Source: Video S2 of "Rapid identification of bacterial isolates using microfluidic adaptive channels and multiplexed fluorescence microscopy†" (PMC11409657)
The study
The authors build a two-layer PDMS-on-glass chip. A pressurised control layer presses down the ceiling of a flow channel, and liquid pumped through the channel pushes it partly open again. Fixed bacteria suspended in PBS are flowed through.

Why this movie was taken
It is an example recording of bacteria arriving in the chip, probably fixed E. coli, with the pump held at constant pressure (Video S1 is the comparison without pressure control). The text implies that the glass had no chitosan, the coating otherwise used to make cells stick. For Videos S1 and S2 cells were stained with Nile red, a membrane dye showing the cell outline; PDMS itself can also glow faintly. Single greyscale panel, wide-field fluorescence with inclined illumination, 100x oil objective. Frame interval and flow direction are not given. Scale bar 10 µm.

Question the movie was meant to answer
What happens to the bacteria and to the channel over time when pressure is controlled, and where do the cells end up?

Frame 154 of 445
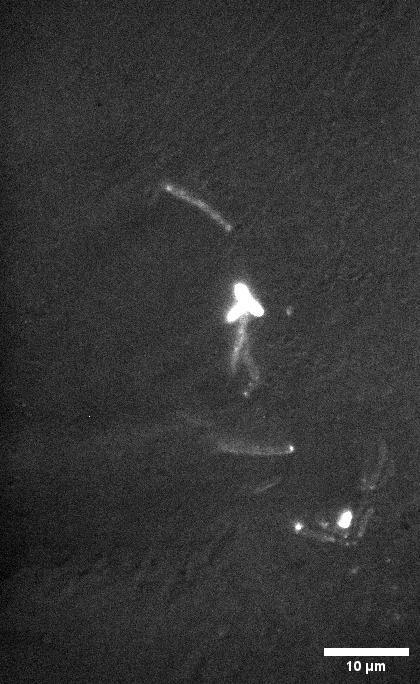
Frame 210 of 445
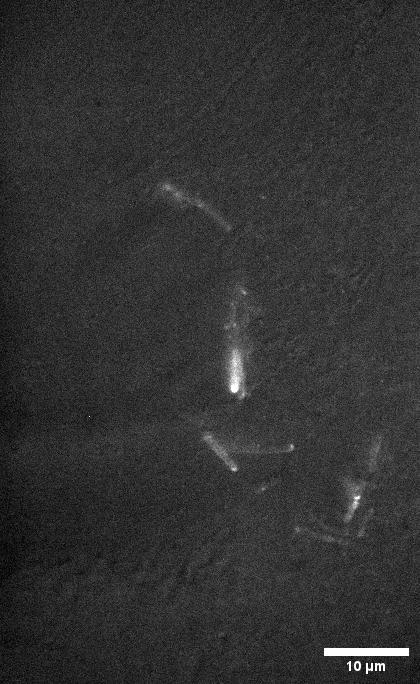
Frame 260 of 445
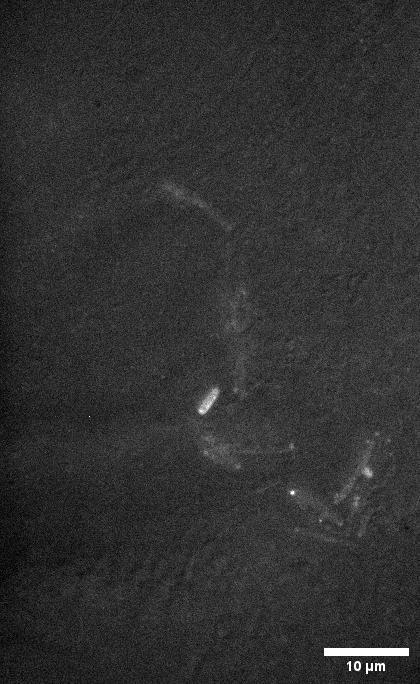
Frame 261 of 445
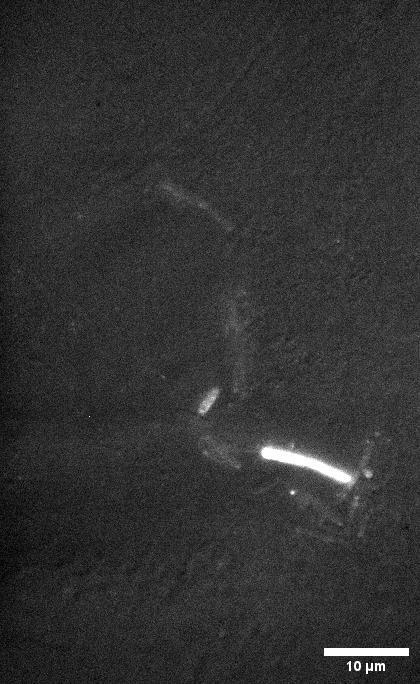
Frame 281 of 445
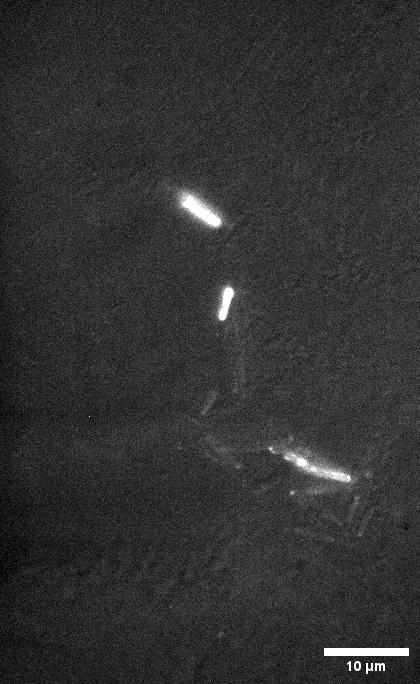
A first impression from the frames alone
The row appears to follow a border between smooth, dark wall and fine-textured wall. Seen in frames: in later frames (for example 305, 368, 419 and 445) the entry side inside the bend looks darker and smoother, while fine relief-like texture is clearer beyond the row. The elbow of the row lies near the end of a faint horizontal wall feature that reaches in from the entry side and is already suggested at 9-26. Inference: where the texture is sharp, the PDMS ceiling may lie close to the glass and in the focal plane; where it is smooth, the ceiling may be lifted into a liquid pocket. The row would then trace the pocket's rim, and a ceiling crease could set the elbow. This would be evidence for a geometric trap that does not depend on the cells themselves. The contrast is weak, and uneven illumination could contribute.

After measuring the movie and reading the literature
Bacteria stop where the chip ceiling turns textured
In one recording, bacteria came to rest where the chip's soft ceiling changes from smooth to textured, probably the rim of a lifted pocket, which is how the authors already describe their trap.

The chip's soft ceiling is squeezed onto the glass and partly lifted again by incoming liquid, so bacteria should stop where the gap becomes too thin. The first reader proposed that the bent row marks this rim because the ceiling looks smooth inside the bend and textured outside.

What failed comes first. Before cells arrive, the border cannot be placed on the future row: once two cell-like marks are masked, only 10 of 35 sampled image rows agree within 2 µm, little above a shifted-row null of 14%. Gap height cannot be measured in this movie. The lower limb's border was not measured.

What is seen is a real difference in the ceiling. In frames 153-440 texture is about 3.1% of background beyond the row and 1.6% on the entry side; with the channel open they are 1.3% and 1.1%. The difference appears on actuation, strengthens until about frame 150, then stays fixed. Late in the movie all 35 image rows along the upper limb have more texture beyond, and 17 to 19 of 35 place the step within 2 µm of the row, against 2-3% by chance shift, though masking of the cells limits this. The darker tone is only a ramp.

Cells respect this zone: 20 of 20 automatic settling events in the upper limb fell in the strip between pocket interior and textured far side. Yet later events settled progressively further upstream while the relief stayed still. I infer that later cells stack on earlier ones, so the trap is not wholly independent of the cells.

The recording without pressure control shows the same ceiling area, shifted 28-30 px. Its far-side texture fades from 2.9 to 1.6%, and its upper-zone settling positions move downstream, 16 of 29 lying beyond the strip. Texture and trapping position thus both change with the ceiling, but that movie's border does not match this row (7 of 35). The other four movies do not help.

A ridge appears on actuation near the elbow. It also exists in the companion movie, moving with time, where no lower-zone event of 31 settled at that elbow position. Its role is unproven.

None of the main idea is new. The authors say the boundary is visible through PDMS autofluorescence and that uncoated glass leaves cells at it, citing this video; Fig. S4 shows the smooth pocket and textured surround, Fig. 2 the mechanism. The half-open valve of PMC4873973 is the nearest other design. What remains is a looser measured match, upstream stacking and a possible fold.

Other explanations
Cells piling on earlier cells: contributes, about 0.7. Upper-limb resting places move upstream (20 events, Spearman -0.82) while relief is fixed (r=0.89). It weakens the reader's "does not depend on the cells themselves". It does not explain the ceiling border.
Uneven illumination alone: about 0.03. Texture survives local normalisation and is nearly equal on both sides in open frames 1-7; it may feed the brightness ramp.
Cell residue or halo makes the border: about 0.1. Texture also fills the cell-free top of the field and recurs in s002 (r up to 0.49 at 28-30 px shift, flipped null at most 0.044). Against me: marks near the line did inflate the early match.
Focal tilt with a flat ceiling: about 0.05. A textured band at lower left (y 530-600) is sharp at the same x as the smooth pocket.

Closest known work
Nearest: PMC11409657 (opened; source), same boundary, cue and end positions. Left as new: only a measurement of the match, the upstream stacking, and a ridge near the elbow.
PMC4873973 (opened): half-open PDMS valve traps E. coli in a subregion set by valve and flow pressures; passages read do not describe a row along a relief border.
PMC7019989 (opened): pneumatic sieve valve accumulates 24.9 µm particles by diaphragm deformation; same principle, larger scale.

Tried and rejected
Withdrawn: early row-border coincidence, carried partly by pre-existing marks. A broad cell mask hid the border. Brightness rejected as a marker, being a ramp. Bright-pixel tally contaminated by bright early background; it gave 1.5% inside the pocket and 14.5% beyond the row. Texture-step-versus-offset curves near the row contaminated late by cells; in s002 they peak 30-60 px upstream of this row. The µm values printed in a check used a wrong bar length. s004's rough area may be ceiling or packed cells.

